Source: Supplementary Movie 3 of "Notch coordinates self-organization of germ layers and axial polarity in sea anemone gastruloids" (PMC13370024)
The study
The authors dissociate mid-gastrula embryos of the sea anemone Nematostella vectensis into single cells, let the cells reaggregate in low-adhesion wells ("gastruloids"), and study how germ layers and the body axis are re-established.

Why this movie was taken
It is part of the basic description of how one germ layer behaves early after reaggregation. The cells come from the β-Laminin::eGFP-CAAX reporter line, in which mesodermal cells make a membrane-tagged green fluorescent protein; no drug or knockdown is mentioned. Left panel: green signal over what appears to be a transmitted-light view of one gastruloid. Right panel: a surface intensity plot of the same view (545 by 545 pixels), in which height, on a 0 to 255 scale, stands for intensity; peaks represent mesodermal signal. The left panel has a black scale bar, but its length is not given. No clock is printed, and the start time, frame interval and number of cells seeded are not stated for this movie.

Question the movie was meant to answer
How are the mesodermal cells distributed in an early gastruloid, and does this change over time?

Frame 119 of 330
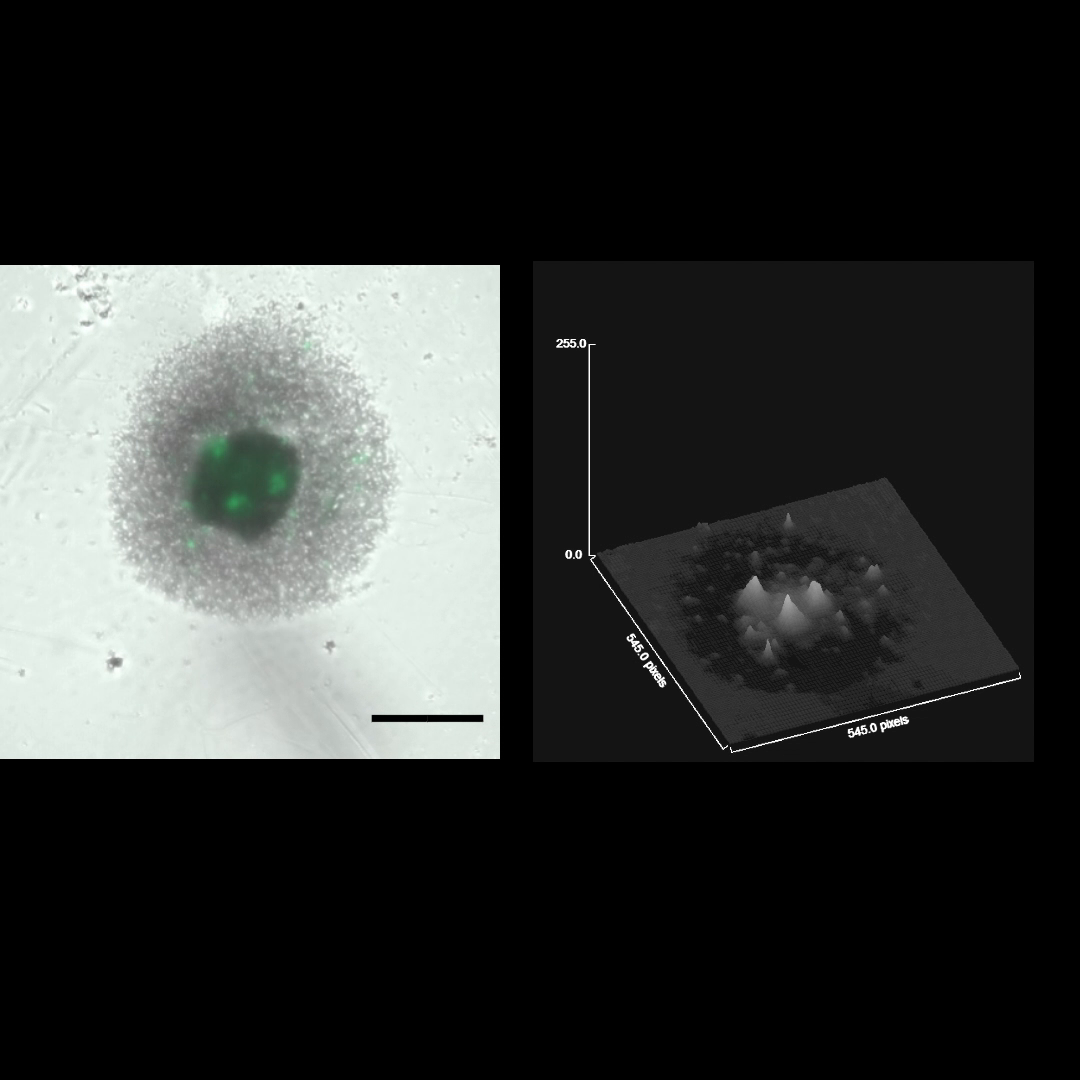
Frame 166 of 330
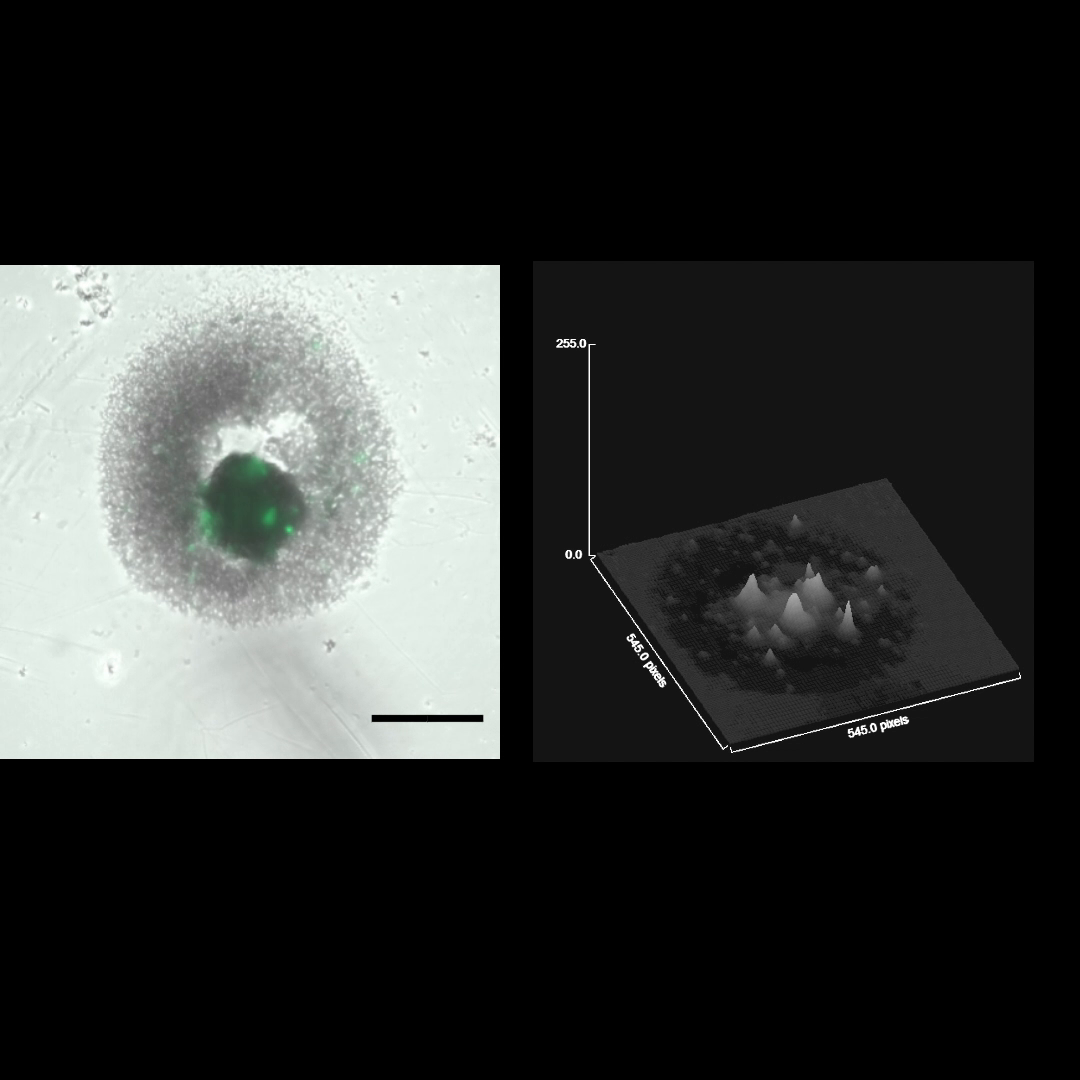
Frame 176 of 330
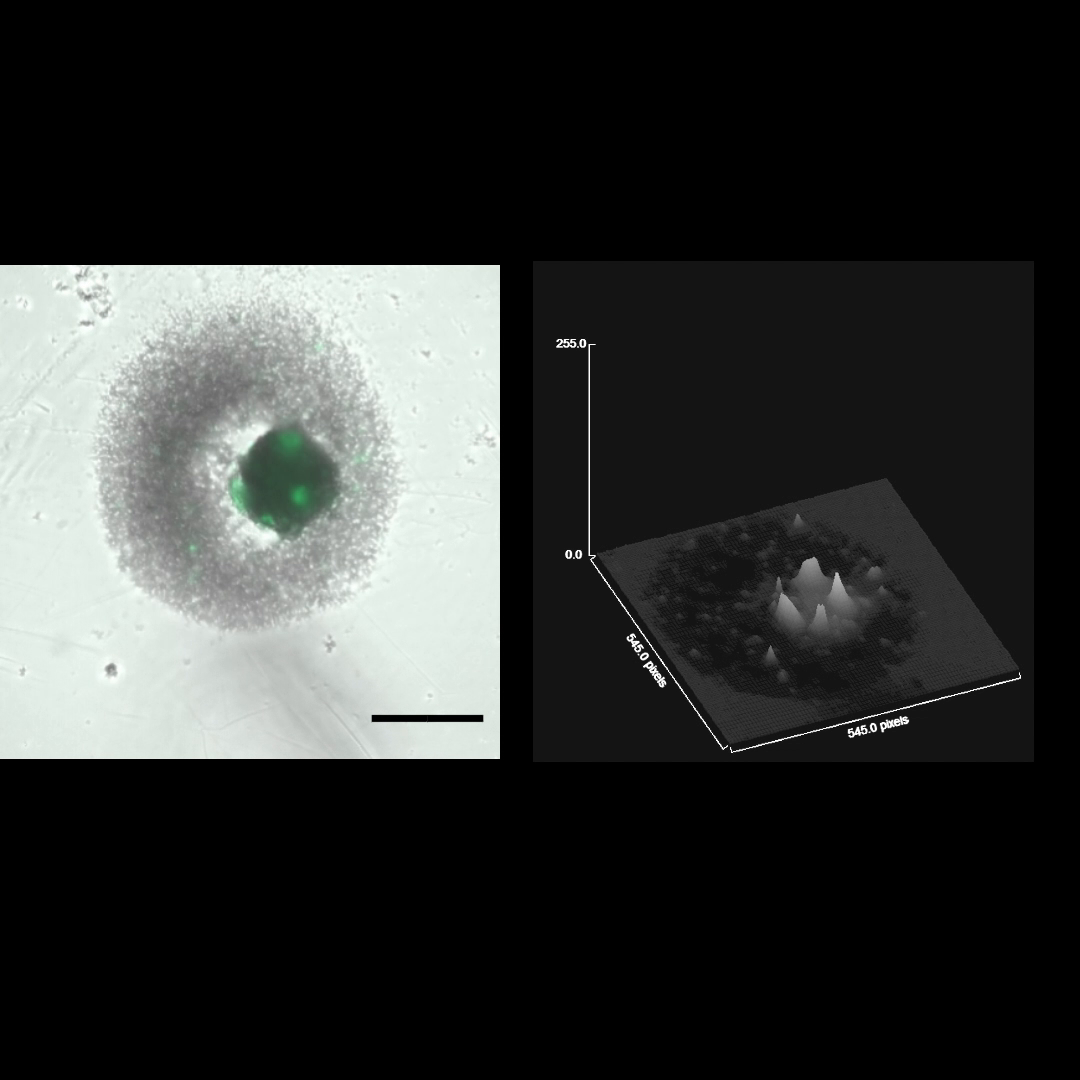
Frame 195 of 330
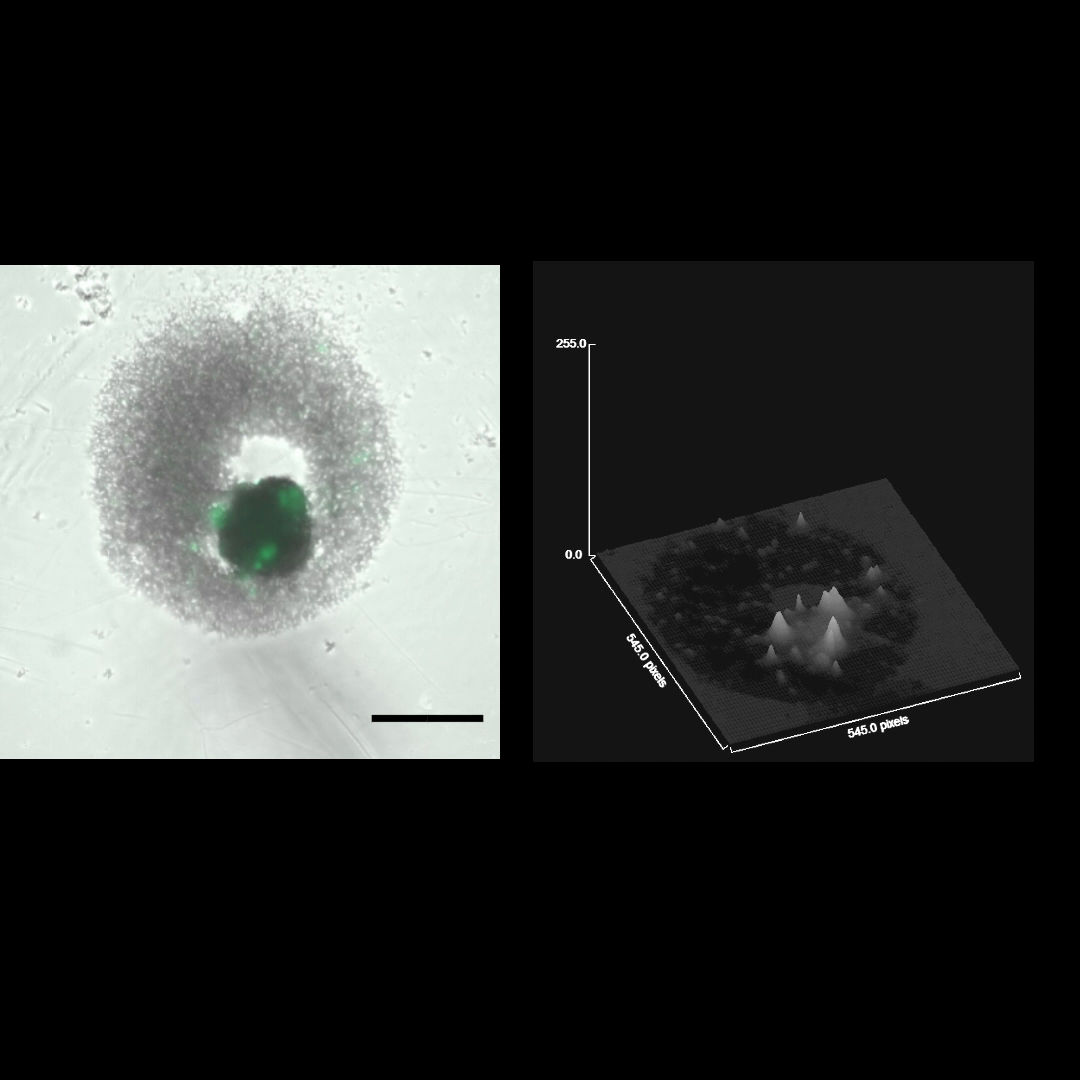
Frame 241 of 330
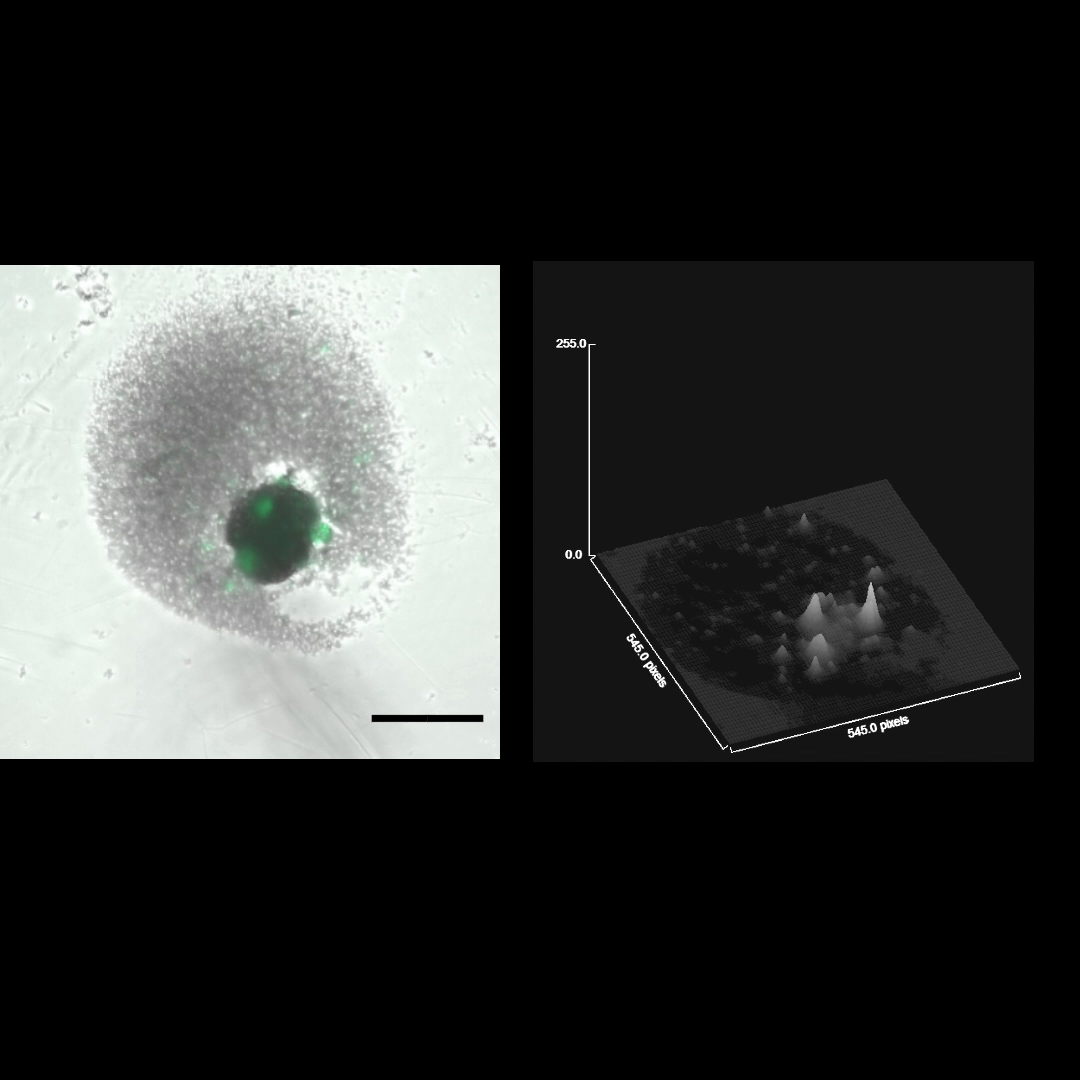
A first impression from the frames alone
Clustered mesoderm becomes increasingly peripheral and protruding, opposite to its final embryonic position. At frame 119 two islands lie well inside the projected outline and one lies at the edge. By frames 176-195 one protrudes as a translucent fringe, and by frames 261-317 two are knobs or lobes on the surface. Mesoderm lies inside the normal embryo, so this looks like a temporary inversion: cells cluster first and settle outside before any internalization. It could follow from lower mesodermal cohesion or higher surface tension of the rest, or it could be extrusion of poorly integrated cells. Projection and rolling can also bring islands to the edge.

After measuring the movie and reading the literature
Mesoderm islands move to gastruloid surface and bulge
As a reaggregated sea anemone embryo compacts, its mesodermal cells gather into about three clumps, at least two of which end up bulging from the outside of the ball, and the source paper already reports this as a main finding.

What could not be tested comes first: the depth of each island, whether ectoderm covers it here, and the force that moves it. This is one gastruloid in one projection.

When mid-gastrula Nematostella cells are reaggregated, mesoderm might be expected to go straight inside, as in the embryo. Here it appears outside first. Over 35 distinct images the core compacts from 76 to 45 pixels in radius, and 8-13 green spots resolve into about three main islands by frame 128. Green at or beyond the rim is at most a tenth until frame 118, 0.40 at 147, and 0.60-0.69 from 260 on. Green strictly outside the core appears from 147, with some threshold-sensitive images, for example 222. Of three islands, all three lie inside the outline at frame 118; at frame 330 two of three lie beyond it and one stays inside at about 0.55 core radii.

Rolling was the chief worry, so I fitted rigid rotation to the three islands. Between frames 118 and 203 rotation fits poorly (0.081 radii) and outward change fits well (0.026), although sliding along the surface remains possible. Between 222 and 330 rotation of islands protruding to 1.2 radii fits nearly as well (0.039 against 0.028). This goes against my first reading: the late outward step need not be movement. Islands confined within the core radius fit worse (0.079), so protrusion is needed, whenever it arose.

One other movie can test this, and it agrees. In Movie 2 red SnailA clusters bulge from the actin-stained body and one enters; the rim fraction exceeds its area share early (0.50-0.59 against about 0.39), not in mid-movie, and later falls below it.

The paper reports this as a main finding. It calls the peripheral clustering surprising, says central mesoderm is also moved outward, and cites this movie. Fig. 3, Figs S2 and S4 and Fig. 7 show protruding clusters, and Fig. 6C shows an external cdh1-positive mass at 1 dpa. Stained 12 hpa clusters lie outside the body, contrary to the proposed refutation.

The temporary inversion is therefore supported; its cause is not. Cadherin1 knockdown leaves aggregates loose (16/16, Fig. S13D), which concerns mesodermal adhesion and not outward sorting. The paper leaves migration or passive pushing open, and a reviewer questioned the adhesion wording. The nearest other paper I opened, on zebrafish, finds tension-driven sorting in culture but not in the embryo. Nothing here is new beyond a radial measurement of one movie.

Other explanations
1. Rolling and projection as the whole account: about 8%. For: rigid rotation of already protruding islands fits frames 222-330 at 0.039 Re; the core turns between images, notably 203 to 213, where island identity is ambiguous. Against: rigid rotation misfits 118-203 (0.081 against 0.026) and cannot put green outside the core unless islands already protrude. It would change when islands became external, not whether.
2. Shrinkage, opacity or display: about 4%. For: core radius falls about 40% and median core green falls. Against: knobs are visible and the trend holds at three thresholds.
3. Extrusion or shedding of poorly integrated cells, as a contribution: about 15%. For: the paper says about 30% of cells are expelled by an unknown mechanism, Fig. 7 draws clusters leaving, Movie 2 has one detached red cluster. Against: 0 of 3 main islands is seen to be shed from frame 213 to 330, where tracking is unambiguous.
4. Loose green halo cells counted as islands: under 5%. Late mean green beside the core is about 2-4.5 times that farther out.

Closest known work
PMC13370024 (opened; the source): same movie, same result, same candidate causes. It adds identity, counts, timing and ingression. Left as new: only a radial measurement of this one movie, not a new finding.
PMC5450835 (opened, passages; nearest other paper): zebrafish ectoderm and mesoderm sort in culture by differential tissue tension, whereas tensions do not differ in the embryo. Same: germ layer sorting in culture differs from the embryo, with a tension explanation. Differs: vertebrate, tensions inferred from images, no protruding clusters that re-enter.
PMC12381260 (search abstract only): Nematostella germ layer identities in embryos; no aggregates in the abstract.
Kirillova et al. 2018 (earlier Nematostella aggregates): not found by search, not read.

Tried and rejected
First segmentation caught the letterbox, replaced in a check. First rotation fit returned nothing, rerun smaller in a check. My earlier argument that the lower island moving from 0.80 to 1.19 Re excludes rolling is withdrawn: rotation of a protruding island fits nearly as well. The earlier brightness-step frame (251) was wrong; it is about 260-261. Unbounded rigid fit gave radii of 1.7-3.0 Re, not physical, and is not used. In Movie 2 the actin mask includes red clusters, so outside fraction is underestimated; edge fraction against inner-rim area is 0.36 against 0.40 at frame 1, 0.50-0.59 against 0.38-0.40 at 4-13, 0.36-0.39 against 0.40 at 28-34, and 0.19-0.31 against 0.37-0.44 at 58-73: a rise then fall, with no excess in mid-movie. Searches gave no nearer prior case.

